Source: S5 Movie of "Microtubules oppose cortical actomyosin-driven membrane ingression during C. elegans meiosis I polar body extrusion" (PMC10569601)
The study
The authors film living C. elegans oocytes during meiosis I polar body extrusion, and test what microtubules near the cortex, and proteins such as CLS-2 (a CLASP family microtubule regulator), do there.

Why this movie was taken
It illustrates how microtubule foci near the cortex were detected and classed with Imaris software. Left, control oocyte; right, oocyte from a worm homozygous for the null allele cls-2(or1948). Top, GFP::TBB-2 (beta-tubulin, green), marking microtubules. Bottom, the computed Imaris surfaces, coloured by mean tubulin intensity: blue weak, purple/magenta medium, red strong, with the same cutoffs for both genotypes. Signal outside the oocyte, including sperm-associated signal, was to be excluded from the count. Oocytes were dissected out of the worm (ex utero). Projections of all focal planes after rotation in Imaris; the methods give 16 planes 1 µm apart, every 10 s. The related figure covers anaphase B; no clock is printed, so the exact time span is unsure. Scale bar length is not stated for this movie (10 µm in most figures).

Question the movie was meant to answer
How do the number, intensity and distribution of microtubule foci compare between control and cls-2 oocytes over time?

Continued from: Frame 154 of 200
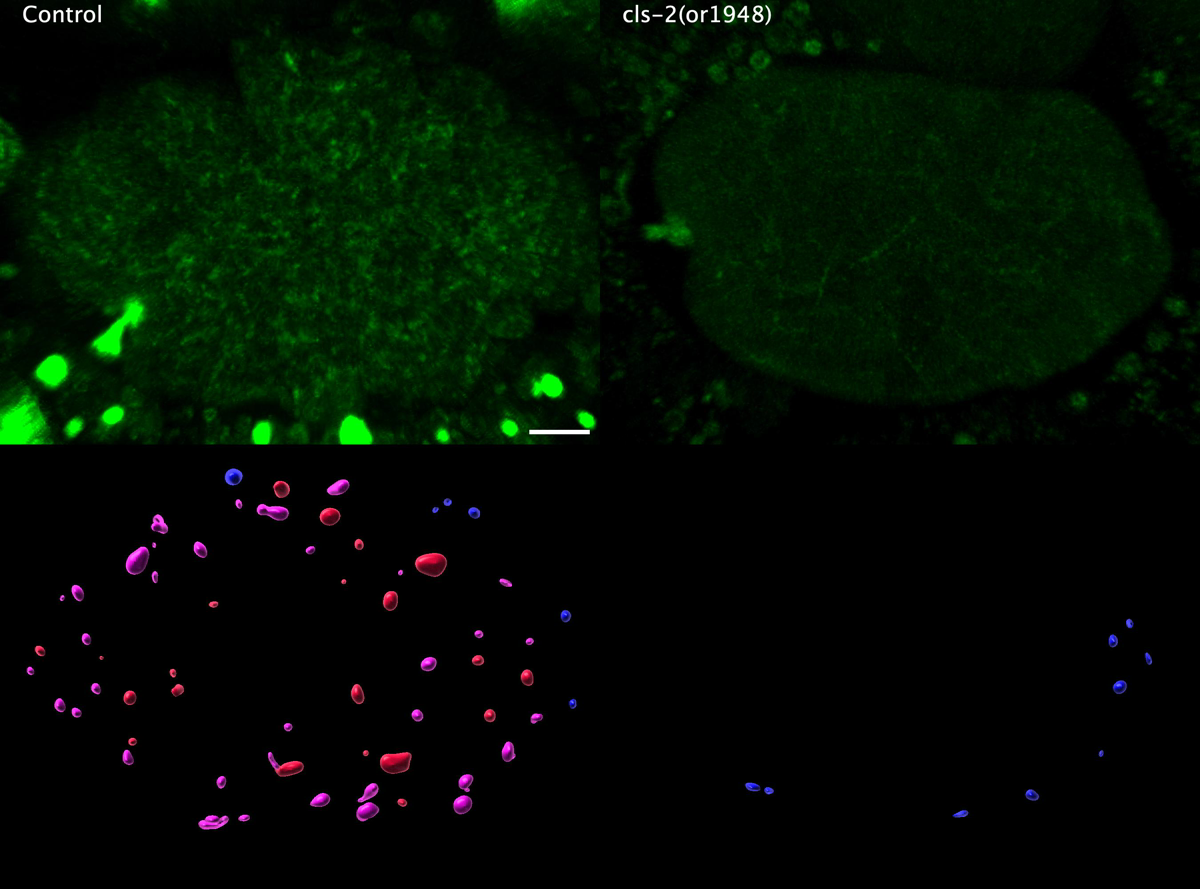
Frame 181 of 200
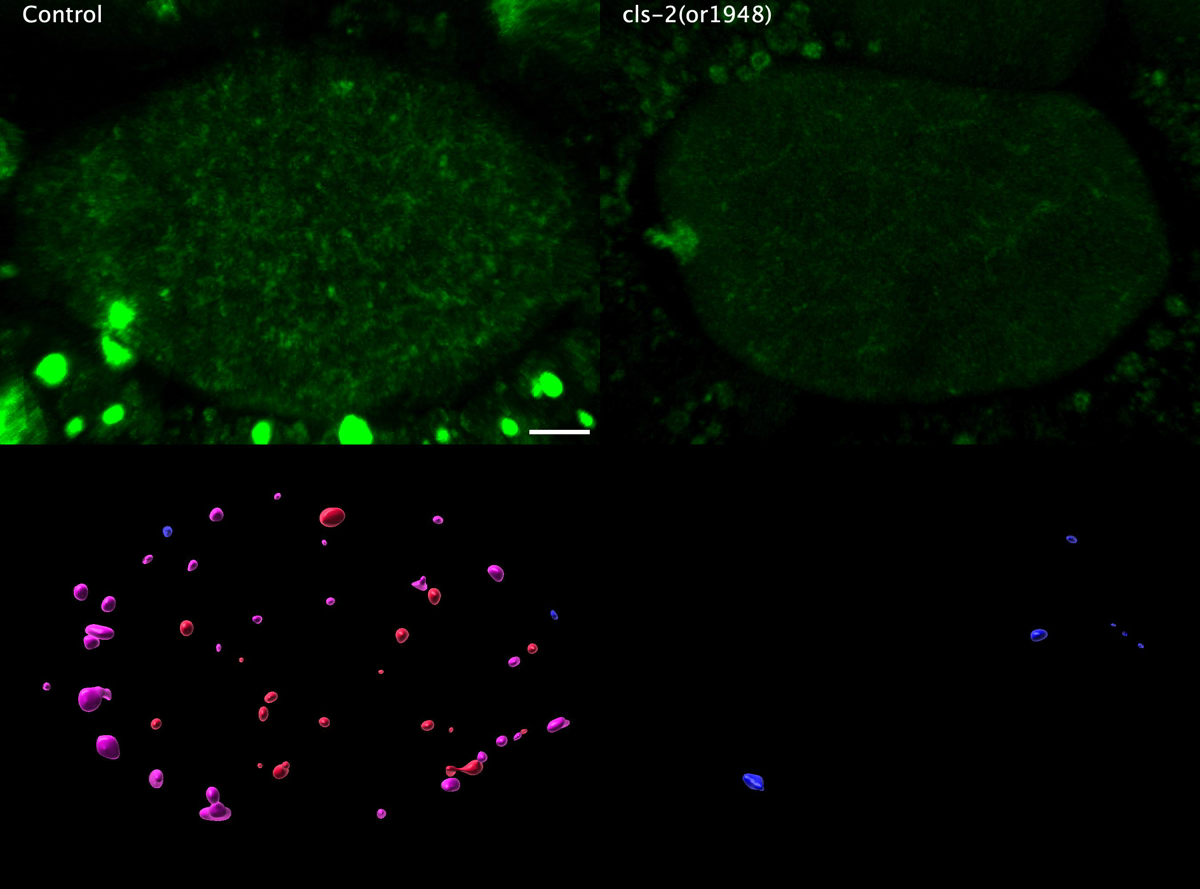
The control oocyte finishes dividing its spindle and relaxes its surface. The dumbbell stretches to nearly twice its starting length, joined only by a thin bridge, then parts into an outer body and an inner one. This is what late anaphase and polar body separation would produce, although no chromosome or membrane marker confirms it. Meanwhile the cleft becomes shallow and disappears, and the edge beside the spindle straightens, leaving a smooth oval. Cortical myosin is known to dissipate late in anaphase as furrowing ends (PMC7571700), which fits, though changing pressure could contribute.

Its microtubule network persists, but its foci fall by almost a third, from about sixty to the low forties. Strong ones drop to fewer than half midway and then partly recover, while weak ones rise briefly and then decline. Large medium clusters collect along the end nearest the spindle, and strong foci, now mostly small, remain inside. Disassembly or loosening fits, but bleaching could contribute because overall tubulin signal is also falling.

The oocyte without CLS-2 still forms filaments but ends with about six foci, all weak. Its earlier gathering at one end was brief, as foci soon spread around the outline. One edge site persists and enlarges without gaining class. Its spindle regains roughly its starting signal, yet the projecting knob stays attached and nothing separates.

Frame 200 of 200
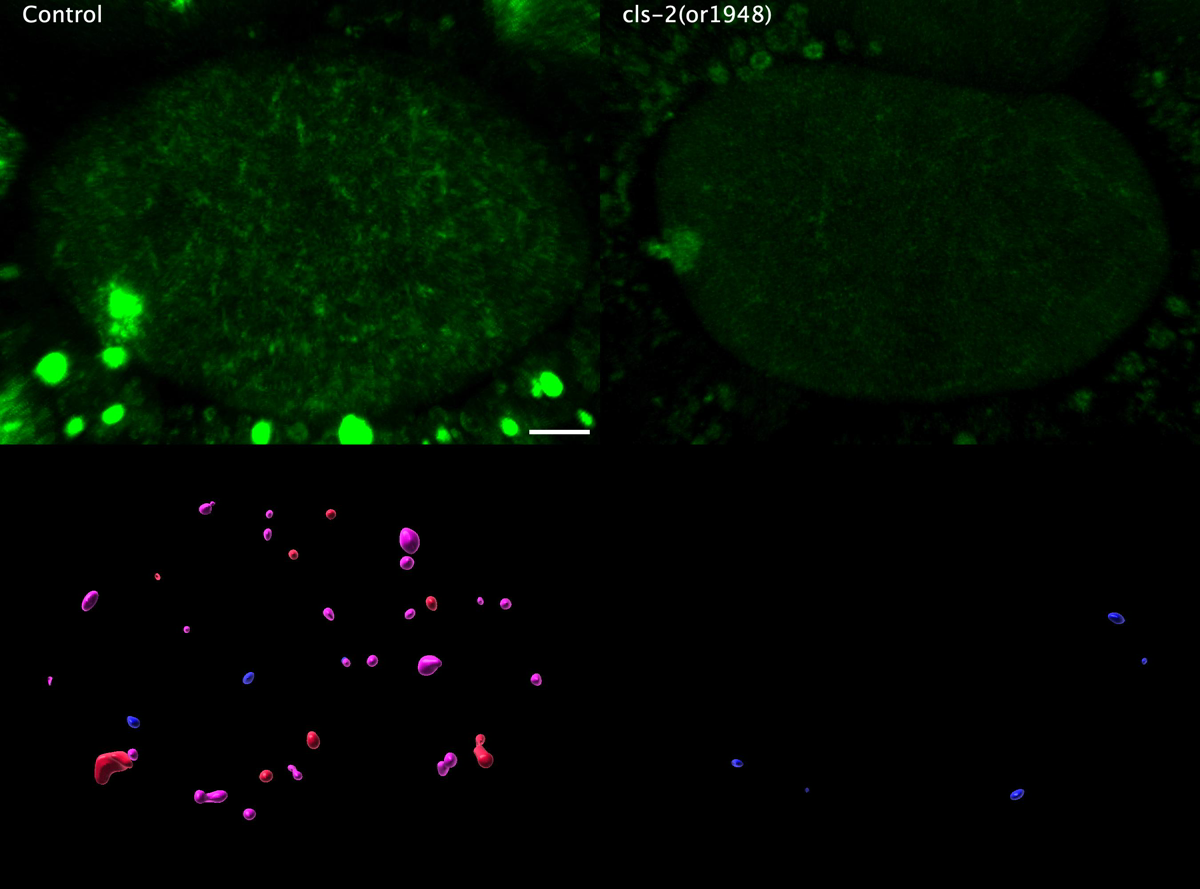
The control oocyte lets its tubulin foci thin out while the network between them persists, its filaments dimmer but not measurably longer. Foci fall from the low forties to about thirty, and strong ones drop by roughly half, leaving mostly medium foci. The middle empties first, then medium foci reappear in the half away from the spindle. Clusters may be disassembling or loosening as the cell leaves anaphase, though bleaching could contribute, since overall tubulin signal has fallen by about a fifth from its mid-movie level.

The inner product of the divided spindle doubles in bright area and gains granular material, while the outer body rounds into a compact polar body-like dot. The inner mass is probably building the meiosis II spindle around the chromosomes kept in the oocyte. Strong surfaces appear around it and then merge into one large surface, which therefore probably marks spindle tubulin rather than a cortical focus.

The oocyte without CLS-2 ends with about five weak foci, scattered around its outline, as its filaments fade. Its spindle stays one bright mass with the small knob attached, so no separation is seen; extrusion failed in about 84% of published cls-2 oocytes (PMC7571700). Throughout, its foci rarely reached medium intensity and were never strong, consistent with CLS-2 promoting microtubule stability or bundling. One oocyte per genotype cannot exclude variation in reporter level or stage.

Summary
The control oocyte maintains a dense, constantly remodelled cortical microtubule network while it completes anaphase B and apparently sheds a polar body. The oocyte lacking CLS-2 forms sparse filaments that gather little tubulin. No clock is shown, so I use frame numbers; the file holds 31 distinct images, about five minutes if they are 10 s apart. Control foci number about 50 to 70 through frame 154, with strong and medium classes rising and falling reversibly, then fall to about 43 at 181 and 30 at 200. Mutant foci hold near twenty until about 94, then fall to about ten by 128 and five by 200.

The control spindle goes from square (1) to oblong (41), elongated (61–101) and dumbbell-shaped (128–154), reaching about 1.8 times its starting length at 167. It then parts into a compact outer body and an inner mass (174–181), and the inner mass grows. The control surface lobes from about 108, is most deeply cleft near 141–161, and is smooth by 174–181. The mutant furrows earlier: one dent from about 28–35, scallops from 68–74 to about 134, smooth by 154. Its spindle dims sharply by 74, then recovers by 181 with an outward knob but no separation.

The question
The control has more foci throughout: roughly 60 versus 20 through frame 101, about 60 versus 10 around 128–154, then 30 versus 5 at 200. Control foci are mostly medium or strong. Mutant foci are nearly all weak, with single medium ones at 41 and 55 and none strong. Control foci occupy both interior and edge, while mutant foci lie mostly near the outline. Both decline, the mutant earlier. Between images about one in five control foci and one in three mutant foci keep their place, so mutant foci are scarcer and dimmer but not clearly shorter-lived.

The movie answers this clearly for these two cells, but only partly for the genotypes. There is one oocyte each, and reporter level is unchecked. Bleaching is not excluded: mutant signal drifts down by about a quarter from the start, and control signal falls mainly after 101. Stage is probably not matched, since the mutant's furrowing begins and ends before the control's. An earlier study had not detected a significant cortical microtubule difference in cls-2 oocytes (PMC7571700). The control's late strong surface beside the inner spindle mass probably includes spindle tubulin and should not count.

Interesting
1. Foci decline as surface furrowing ends in each cell. Control strong foci halve between 154 and 161, before the spindle parts, and totals keep falling as the surface smooths. Mutant foci halve between about 94 and 128, late in its own furrowing. Leaving anaphase may disperse cortical clusters. Confidence is low to moderate because of bleaching. Test: align many oocytes to anaphase onset with labelled chromosomes and correct for bleaching.

2. The mutant spindle loses most of its tubulin signal above cytoplasm (1–74), recovers, and grows a knob without dividing. This fits published loss of spindle microtubules in anaphase and an 84% extrusion failure rate (PMC7571700); the recovery may be meiosis II assembly. Confidence is moderate for the dimming and low for the knob being an attempted polar body. Test: add chromosome, membrane and contractile-ring markers.

3. Mutant filaments sometimes become long (74) or cross the middle (154) while yielding few or no foci. Assembly may therefore be separable from bundling or accumulation. Confidence is moderate, because a shared cutoff can miss dim clusters. Test: track growing ends with EBP-2, measure microtubule lifetimes, and rescue with CLS-2 variants altered in their microtubule-stabilising domains.

